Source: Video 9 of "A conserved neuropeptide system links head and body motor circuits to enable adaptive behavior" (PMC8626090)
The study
The authors ask how the NLP-12 neuropeptide and its candidate receptors, CKR-1 and CKR-2, affect movement in the nematode Caenorhabditis elegans, comparing wild-type and mutant animals on food and after removal from food.

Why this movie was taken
It is an example of the single-worm tracking used to measure posture. One wild-type (N2) one-day adult moves on an agar plate with a thin lawn of OP50 bacteria, with no drug or light stimulus. It is a single bright-field panel with no fluorescent marker. Coloured lines and dots from the tracking software (Worm Tracker 2) lie over the animal; the paper does not explain each colour. The software divides the worm into head, neck, midbody, hips and tail; body bend is the angle at the midbody between neck and hips, and head bends are measured separately. The caption calls it a 20-s video, sped up 4×; no clock or scale bar is visible in the frames supplied.

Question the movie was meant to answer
How does a wild-type worm bend its head and body while moving on food, and can tracking follow this?

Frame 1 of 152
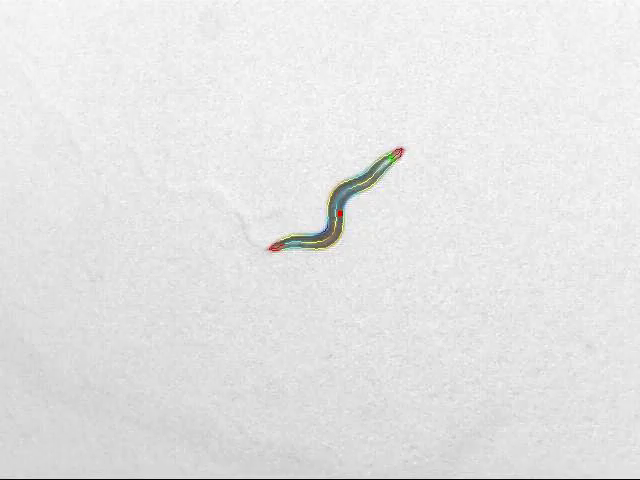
A one-day adult worm lies on its side on the thin bacterial lawn, so its bends are dorsoventral, made by contracting muscle along one side while the opposite side relaxes. From other work, cholinergic motor neurons excite body-wall muscle and also drive GABAergic neurons that relax the opposing side. Forward waves start near the head and pass tailward, sustained partly by stretch feedback, and they push against the surface to propel the animal. Head muscles have additional motor neurons, including SMD and RMD, so the head can swing partly independently of the body. NLP-12, a cholecystokinin-like peptide made chiefly by the stretch-sensitive interneuron DVA, modulates this circuit in some states: in other work its loss barely changes crawling in well-fed worms but blunts the deeper bends made after food removal (PMC4148232). This wild-type animal provides the reference for how deeply head and body bend on food.

Here the body holds an S, with opposite bends in front of and behind the midbody, as expected if dorsal and ventral muscles are active in alternating regions. The rear bend is the deeper, turning the body through about 80° against about 55° for the one in front. The anterior is nearly straight, so no strong head bend is under way. A faint wavy track leads away from the tapered lower end, suggesting that this is the tail and that the worm has been crawling forward, head toward the other end. One frame cannot confirm direction or speed.

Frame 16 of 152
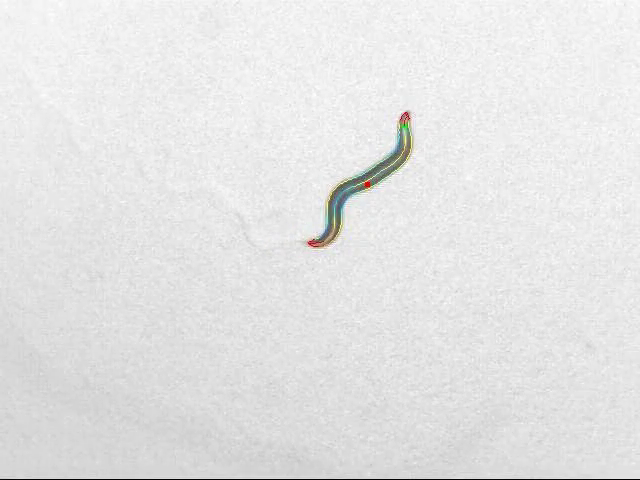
The worm crawls forward by passing bends tailward while launching a new one at its head, which confirms the direction inferred earlier: the head leads, and the tail follows the path the body has just taken, toward the end of the faint track. It advances about a fifth of a body length. The existing bends stay nearly fixed on the agar while the body slides through them, so the bend that began ahead of the midbody now lies behind it. Little slip suggests that the muscle wave is well matched to the surface's sideways resistance.

The nearly straight head first tilts slightly to one side. It then reverses and builds a bend on the other side over about five frames, and this bend spreads into the neck as the animal moves on. By the end the tip is already turning back. The neck bend opposes the next bend behind it, as alternating dorsal and ventral contraction requires. Head motor neurons such as SMD and RMD probably started the swing, with stretch-sensitive motor neurons then carrying it backward; neither is visible here.

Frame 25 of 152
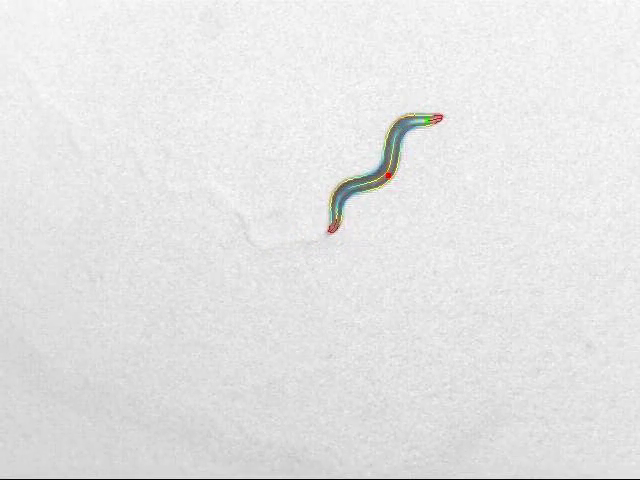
The worm's head now swings to the opposite side, adding the next half-wave to its forward crawl. The head first extends ahead, then curves over quickly before the rest of the body has moved far. As the animal advances, this bend passes into the neck while the head in front straightens and its tip just starts to tilt back the other way. The head muscles have therefore begun to reverse while the neck is still bent, consistent with semi-independent control of the head, probably by SMD and RMD.

The earlier neck bend now reaches the midbody, which was nearly straight and becomes clearly curved, so body-bend angle rises as each wave passes. The rearmost bend runs off the tail, and the tail leaves a fresh stretch of track behind it. Alternating bends still fill the body, showing that dorsal and ventral excitation remains coordinated. DVA could sense this curvature and tune bend depth through NLP-12, but one unperturbed animal cannot test that.

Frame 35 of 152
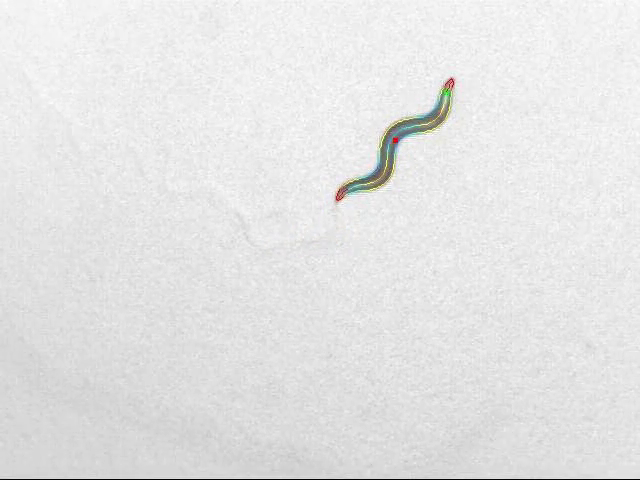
The worm completes the head reversal hinted at earlier, starting the next opposing half-wave while it keeps crawling forward. The tip leads: it turns sharply away from the previous bend, then the curve deepens and spreads into the neck as the body advances. The tip briefly straightens partway through and turns again, perhaps a small exploratory head movement on top of the slower bend, though tracking jitter at the narrow tip could add to it.

Meanwhile the midbody moves from strong curvature through a nearly straight stretch into the opposite bend, reaching about its full depth by the end, so dorsal and ventral muscle there have probably exchanged activity. Midbody angle thus falls to near zero while the new head bend grows, then rises on the other side as the head tip eases, so head and midbody bends are out of step and need separate measurements. The older bends drift only slightly on the agar, and head, midbody and tail all advance about 18% of a body length, showing continued efficient propulsion. Bend depth stays moderate and regular, with no deep turn.

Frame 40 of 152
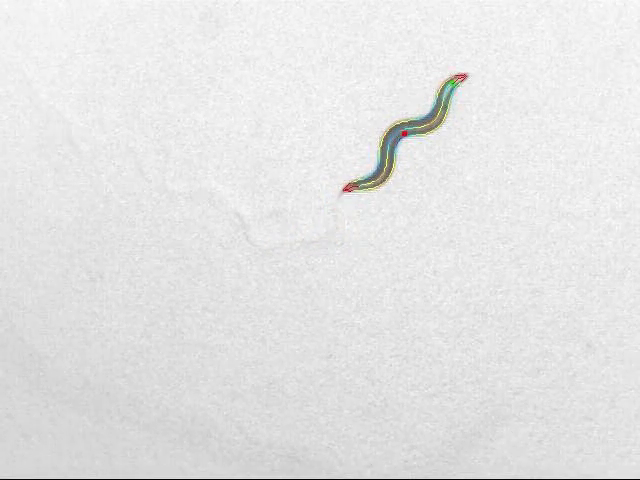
The worm starts the next half-wave by reversing its head bend again, so the head keeps alternating as it crawls forward. The head first extends ahead, with only its tip tilting, and then curves progressively toward the opposite side. The neck just behind stays bent the other way, so antagonistic head muscles are probably already active in front of an opposing neck contraction. This swing builds over about four frames; SMD and RMD may grade its timing, but the movie does not show their activity.

Farther back, the midbody stays near the crest of its bend, while the bend itself holds its place on the agar. The tail tip uncurls into line with the bend ahead of it as the oldest half-wave runs off the rear. The tail advances along the same path as the body, so propulsion continues with little slip, and bend depth remains moderate.

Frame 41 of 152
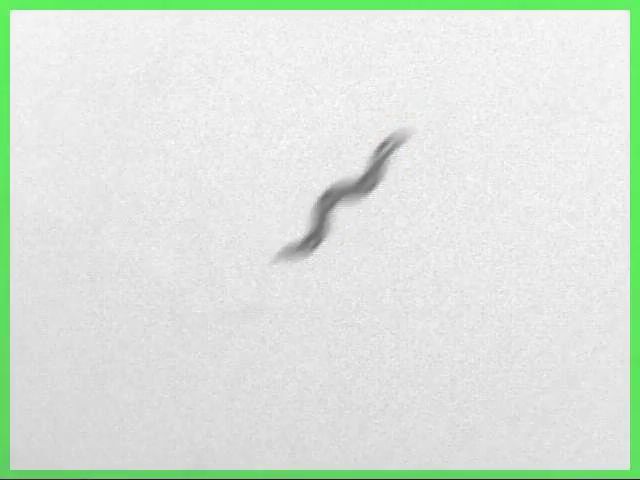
The worm almost certainly keeps its forward-crawling posture here. It has not made a sudden reversal, even though its whole body appears to jump back toward its tail by a large part of a body length in one frame. Head, midbody and tail shift together while the same alternating bends persist. In a real reversal the worm would withdraw by passing bends from tail to head, with the body sliding back through curves that stay nearly fixed on the agar. The uniform shift, motion blur and missing tracking overlay instead point to the stage recentring the animal.

The retained bends suggest that dorsal and ventral muscles are still contracting in alternating regions, with no visible switch from the forward to the backward motor program. The anterior looks straighter, but the smear runs roughly along the body axis and could flatten a shallow head bend, so this frame cannot show whether the latest head swing has progressed.

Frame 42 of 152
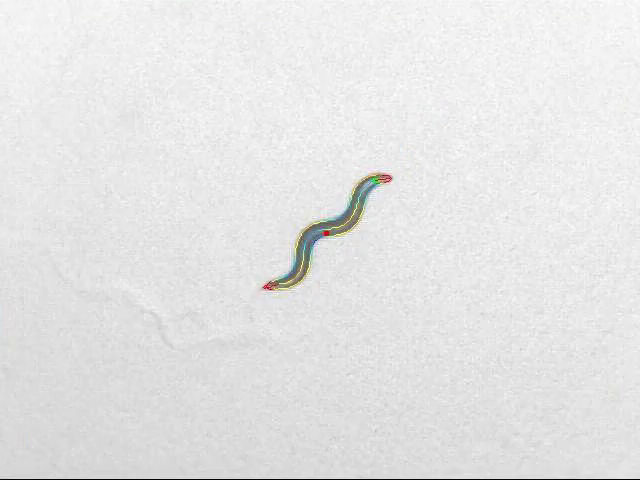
The worm is still in its forward-crawling posture, and the sharp view supports the earlier reading that the stage moved and the animal did not reverse. Worm and plate track are both displaced, while the sequence of alternating bends survives intact. A switch to backward crawling would need a wave travelling from tail to head, and none is seen. Judged against the old track on the plate, the worm crept forward by about 3% of a body length while the stage moved, close to its usual pace.

The head is clearly curved, with the neck behind it bent the opposite way, so the straight anterior in the last frame was probably smear and not a relaxation of head muscles. This fits the head swing already under way, with opposing muscle activity in head and neck. The midbody now lies near the changeover between two opposite bends, where dorsal and ventral activity would be roughly balanced and body-bend angle low even though the head is bent. Bend depth remains moderate.

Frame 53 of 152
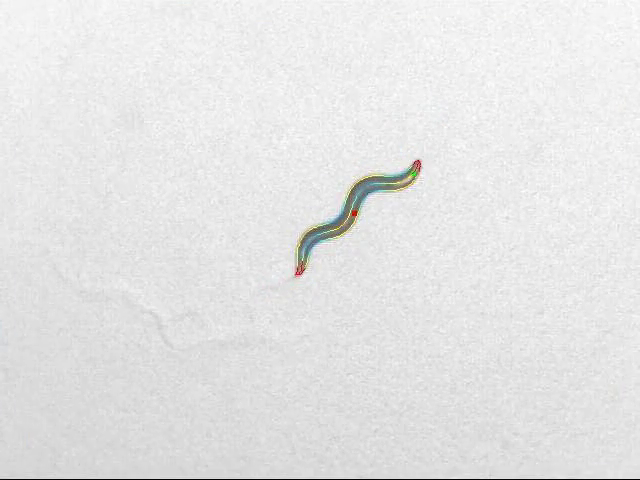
The worm keeps crawling forward after the stage shift and begins another half-wave, which supports the view that the forward motor program was never interrupted. The head first completes its existing bend, its tip curling slightly farther to that side. It then straightens, and the tip turns the opposite way before the curve deepens toward the neck. The straight phase is probably the handover between opposing head muscles, with SMD and RMD likely helping to time it. The old head bend stays almost where it was made, so the advancing neck now occupies it.

The midbody slides through one bend and reaches the next changeover, so its angle should rise and then fall again while the head swings the other way. Behind it, the last half-wave runs off the tail, which straightens into the bend ahead and leaves a faint fresh track. Head and tail advance by similar amounts, and bend depth stays moderate, as expected for efficient crawling with little slip.

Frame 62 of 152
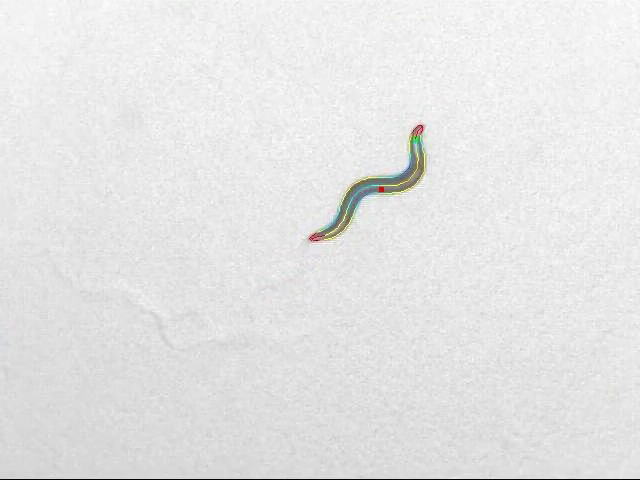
The worm deepens its current head bend into its strongest neck curve so far while crawling forward faster than before, about 21% of a body length over the interval. The head bends unevenly: the tip flicks briefly outward twice, then the head curls steadily inward until the anterior stands about perpendicular to the stretch behind it, turning through roughly 100°. The flicks are probably small exploratory head movements, though tip-tracking jitter may contribute. By the end the tip turns back the other way while the neck stays strongly bent, so the next half-wave is starting. A longer or stronger contraction on one side, perhaps SMD-driven, would produce such a deep bend; it could begin a turn or be one large undulation. Bend depth therefore varies from half-wave to half-wave, even in an undisturbed animal, since the bend now at the midbody and hips is only about half as deep.

The midbody slides through the crest of an older bend into a straighter stretch, so its angle rises and falls as predicted. That crest barely moves on the agar, and the tail straightens into line behind it, indicating that propulsion continues with little slip.

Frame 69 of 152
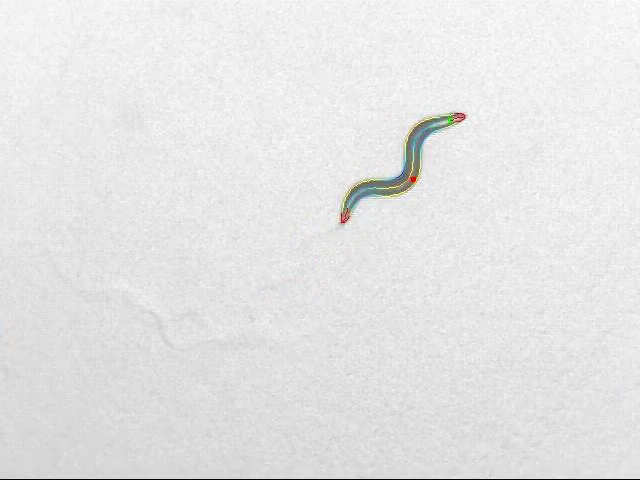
The worm completes the head reversal already under way, and the strong neck bend travels into the midbody as it crawls on at its fastest pace so far, nearly 3% of a body length per frame. The tip leads, the new curve builds within a few frames and spreads into the neck, and then the head extends nearly straight. This opposing bend brings the head back, and the tail-to-head axis points almost as it did before. The deep bend was therefore mostly one large undulation and not a lasting steering turn.

The midbody, previously in a nearly straight stretch, now sits in that bend, so its angle has risen. The bend has lost about a fifth of its head depth but stays marked on arrival, turning the body through about 80-85°, which suggests that a deep head swing can set the depth of the later body bend. Stretch feedback between neighbouring motor neurons probably carries it, though the animal threading through its own track could help. Bends drift back only slightly while the body advances farther. Meanwhile the rearmost half-wave runs off and the tail swings into the next limb.

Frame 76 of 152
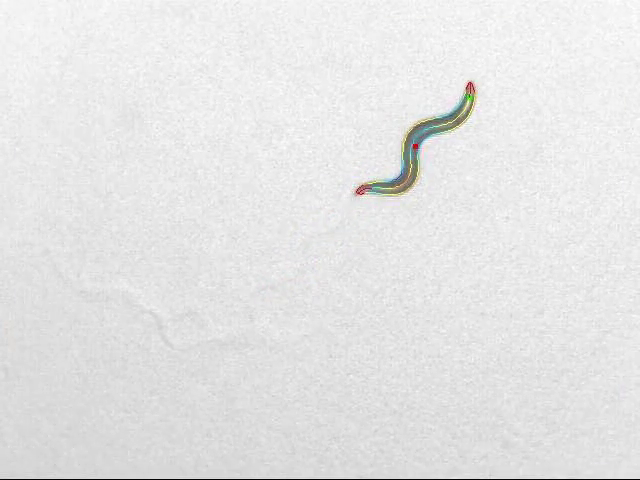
The worm starts another half-wave at its head while the deep bend passes from the midbody toward the hips, so forward crawling continues. The nearly straight head tilts at its tip, swings to the side opposite the neck bend within a few frames, eases back briefly and then curves again, more broadly, toward the neck. The brief easing may be a small exploratory movement superimposed on the slower swing, or tip-tracking jitter. The sustained curve probably reflects a handover between opposing head muscles, with SMD and RMD likely contributing.

The midbody slides off the deep crest, passes the straight changeover about midway through the interval and enters the next, opposite bend, so its angle falls as the head bend grows and then rises on the other side. The deep bend stays marked behind it, still turning through about 85°, and nearly fixed on the agar, strengthening the idea that depth set at the head persists as the wave passes tailward. The rearmost half-wave runs off as the tail straightens into line, and head, midbody and tail advance by similar amounts, indicating little slip.

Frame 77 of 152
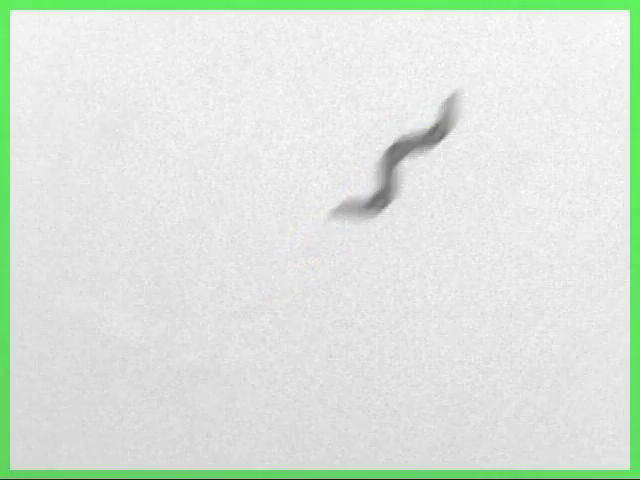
The worm almost certainly holds its forward-crawling posture through a second stage recentring. Its whole body shifts tailward within one frame, yet the same alternating bends remain at nearly the same positions along the body. A true reversal would draw the tail back along its own path while the body slid through bends nearly fixed on the agar, as a wave ran from tail to head. Here the bends jump with the animal, and the image is smeared with no tracking overlay, as in the earlier stage move.

The deep bend still lies behind the midbody, with the opposite bend around the midbody itself, so dorsal and ventral muscles are probably keeping their alternating pattern of contraction, with no sign of a switch to the backward motor program. The head looks straighter than a frame ago, but smear roughly along the body axis could flatten its curve, so this does not show that the head muscles have begun their next reversal.

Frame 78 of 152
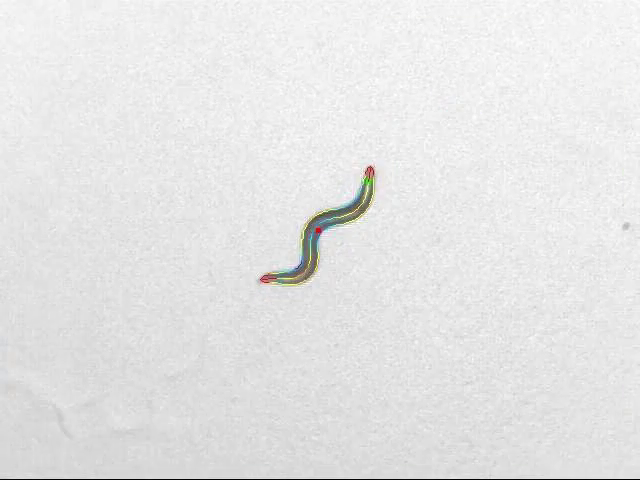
The worm is still in its forward-crawling posture after the second recentring, with bends alternating from head to tail and no sign of a reversal. The sharp image agrees with the stage-shift reading, because animal and plate track jump together while the sequence of bends survives. Judged against that track, the worm crept forward about 3% of a body length under its own power.

The head and neck form a broad curve, with the tip turned slightly inward, so the straighter head in the last frame was probably mostly smear. The head swing begun earlier therefore persists, and head muscles on that side are probably still contracting. The opposite bend now has its crest at the midbody, so the body-bend angle there is about at its peak. The deep older bend, now near the hips, is still marked, which fits bend depth being kept as the wave travels tailward.

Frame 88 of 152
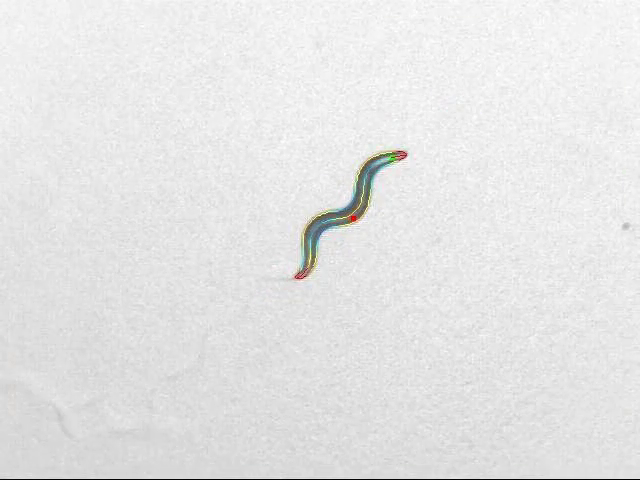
The worm starts its next half-wave at the head while the deep bend runs from the hips into the tail, so forward crawling continues after the recentring. The head first extends ahead, and then its tip turns to the opposite side and the curve builds within a few frames. The tip eases back briefly before settling into a broader bend that reaches the neck. The head muscles have probably handed over from one side to the other, with SMD and RMD likely contributing; the easing could again be an exploratory movement or tip-tracking jitter.

The midbody leaves the crest it occupied, crosses a straighter stretch and enters the opposite bend. Its angle therefore falls to zero and then rises on the other side, nearly to that bend's full depth. The bends hold their places on the agar, while head, midbody and tail advance by similar amounts, showing little slip. The deep bend is now partly off the rear but still hooks the last part of the tail, which leaves a faint fresh track as it slides forward.

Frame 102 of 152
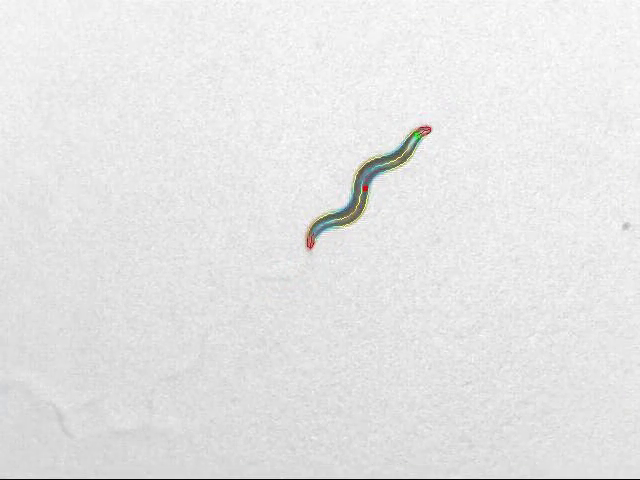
The worm slows as it starts another opposing half-wave at its head, with faster head movements superimposed on the slower body wave. Its advance falls from nearly 2% of a body length per frame to about 1% by the end. The tip first curls slightly farther into the old bend, then swings sharply to the opposite side and deepens. It eases outward, curves in again and finally turns back the other way. The head itself visibly changes direction, and similar easing has now accompanied several half-waves, so real exploratory head movements explain it better than tip-tracking jitter. In other work SMD drives head-casts, bends that stop in front of the midbody, and these become commoner when crawling slows (PMC7014571). The last turn could be another such movement or the start of the next reversal. Meanwhile the new bend weakens to about 30° as it enters the neck.

The midbody stays near the crest it had reached and then slides to the straighter changeover ahead, so its angle holds and then falls without following each head flick. The bends stay nearly fixed on the agar while head, midbody and tail advance similarly, a little under a fifth of a body length in all. The deep bend finally leaves the tail, the half-wave behind it follows toward the tail end, and the remaining bends are moderate, so the deep bend was not a lasting change in amplitude.

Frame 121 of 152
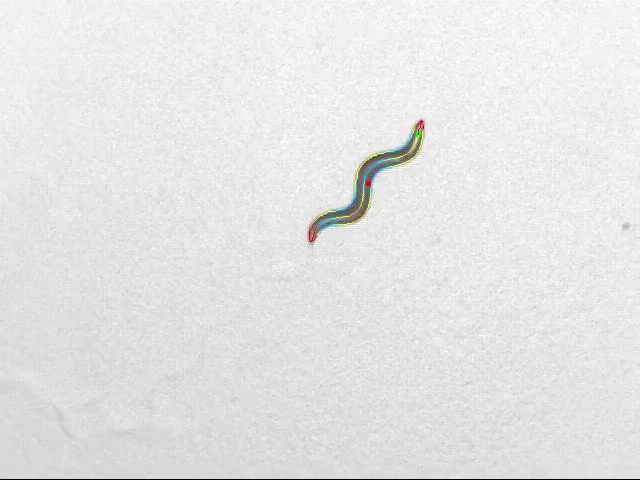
The worm slows almost to a stop and then, in the last three frames, slips backward, while its head keeps moving. After advancing only about 7% of a body length over some 16 frames, tail, midbody and head all shift tailward by about 5%. The plate background stays fixed, so this is not a stage recentring. The body slides back through bends that stay nearly in place, as expected at the start of a true reversal, though one small shift cannot show whether it will continue. AVA and other backward command neurons may be becoming active; passive settling is also possible.

The head first curls farther in the direction it was turning, then straightens and swings to the other side, deepening the existing neck bend before easing and curling again. The earlier turn never travelled past the head, so it fits a head-cast of the kind SMD drives in other work, which is favoured when crawling slows (PMC7014571). The bends behind the neck barely change phase until the slip begins, so head muscles can swing while the body wave stalls.

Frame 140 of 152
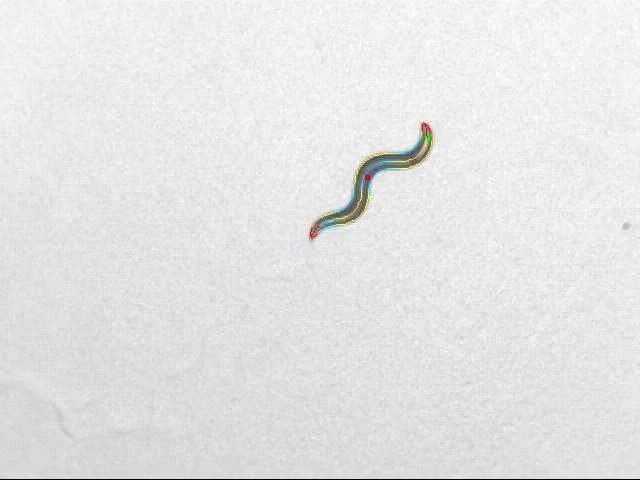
The worm makes a brief, true reversal and then resumes forward crawling, which makes passive settling unlikely as the cause of the earlier slip. It backs up a further 14% of a body length, nearly a fifth counting that slip: the tail re-enters its own track and curls, while the body slides through bends nearly fixed on the agar. The bend at the head runs off the front, so the wave passes from tail to head. From other work, AVA and A-type motor neurons drive this program, and AVB and B-type motor neurons promote forward crawling (PMC5780044).

The body then pauses while the head curls over, deepening the neck bend. As forward motion returns, the head straightens and swings the other way into a strong bend of nearly 100°, and the tail uncurls. The worm ends slightly ahead of where the interval began, with nearly the same heading and no lasting turn. Head muscles thus kept bending during the probable handover between backward and forward circuits.

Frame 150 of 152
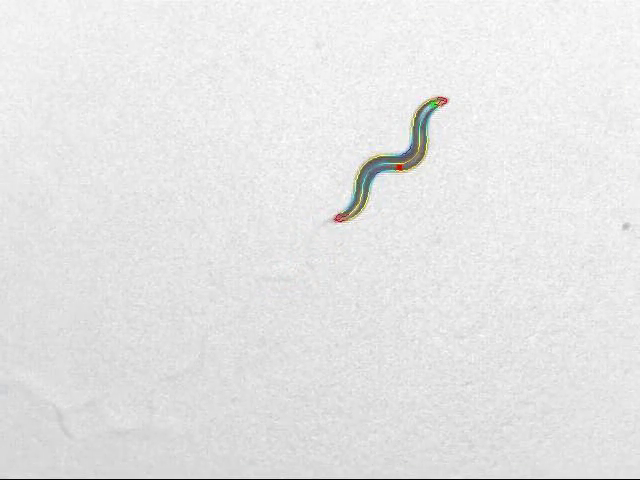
The worm keeps crawling forward after its brief reversal and starts another half-wave at the head, so the forward program, which in other work depends on AVB and B-type motor neurons, now appears re-established. Head and tail advance together by about a sixth of a body length, and the tail leaves a faint fresh track.

The curled head first extends ahead, then its tip turns to the opposite side, eases slightly and curves more strongly. Head muscles have probably exchanged activity, with SMD and RMD likely contributing. The previous head bend stays almost fixed on the agar and moves back through the neck toward the midbody, so the swing made as forward motion resumed does travel tailward, unlike the head-cast before the reversal.

The midbody slides over an older crest into the straighter changeover, so its angle rises and then falls, while the rearmost bend runs off the tail. The bend made on resuming is deep, about 97° at the head and still nearly 80° ahead of the midbody, similar to the earlier deep bend. The worm therefore restarts with a marked undulation among otherwise moderate bends; one event cannot show whether reversals usually do this.

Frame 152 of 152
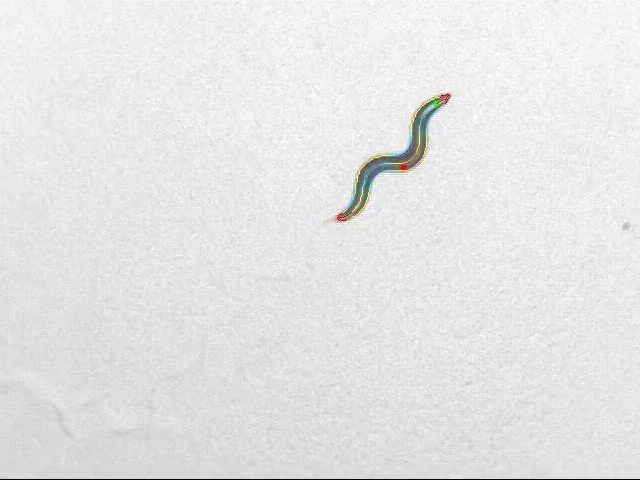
The worm keeps crawling forward, by only about a fiftieth of a body length, while its head eases out of the bend it has just made. The tip turns outward, mostly in the first frame step, and leaves the anterior straighter, but the neck stays curved. Head muscles on the bent side are probably relaxing as their antagonists engage, perhaps through RMD or SMD activity. This could be another exploratory head movement or the start of the next half-wave; the movie ends too soon to tell.

Behind the neck, the bends keep their shape and stay nearly fixed on the agar as the body and tail edge through them, so the forward wave continues with little slip. The midbody has just passed the changeover and begins to enter the deep bend ahead of it, so its angle is starting to rise while the head bend falls. These opposite changes again show why head and midbody need separate measurements, and the tracking outline follows both here.

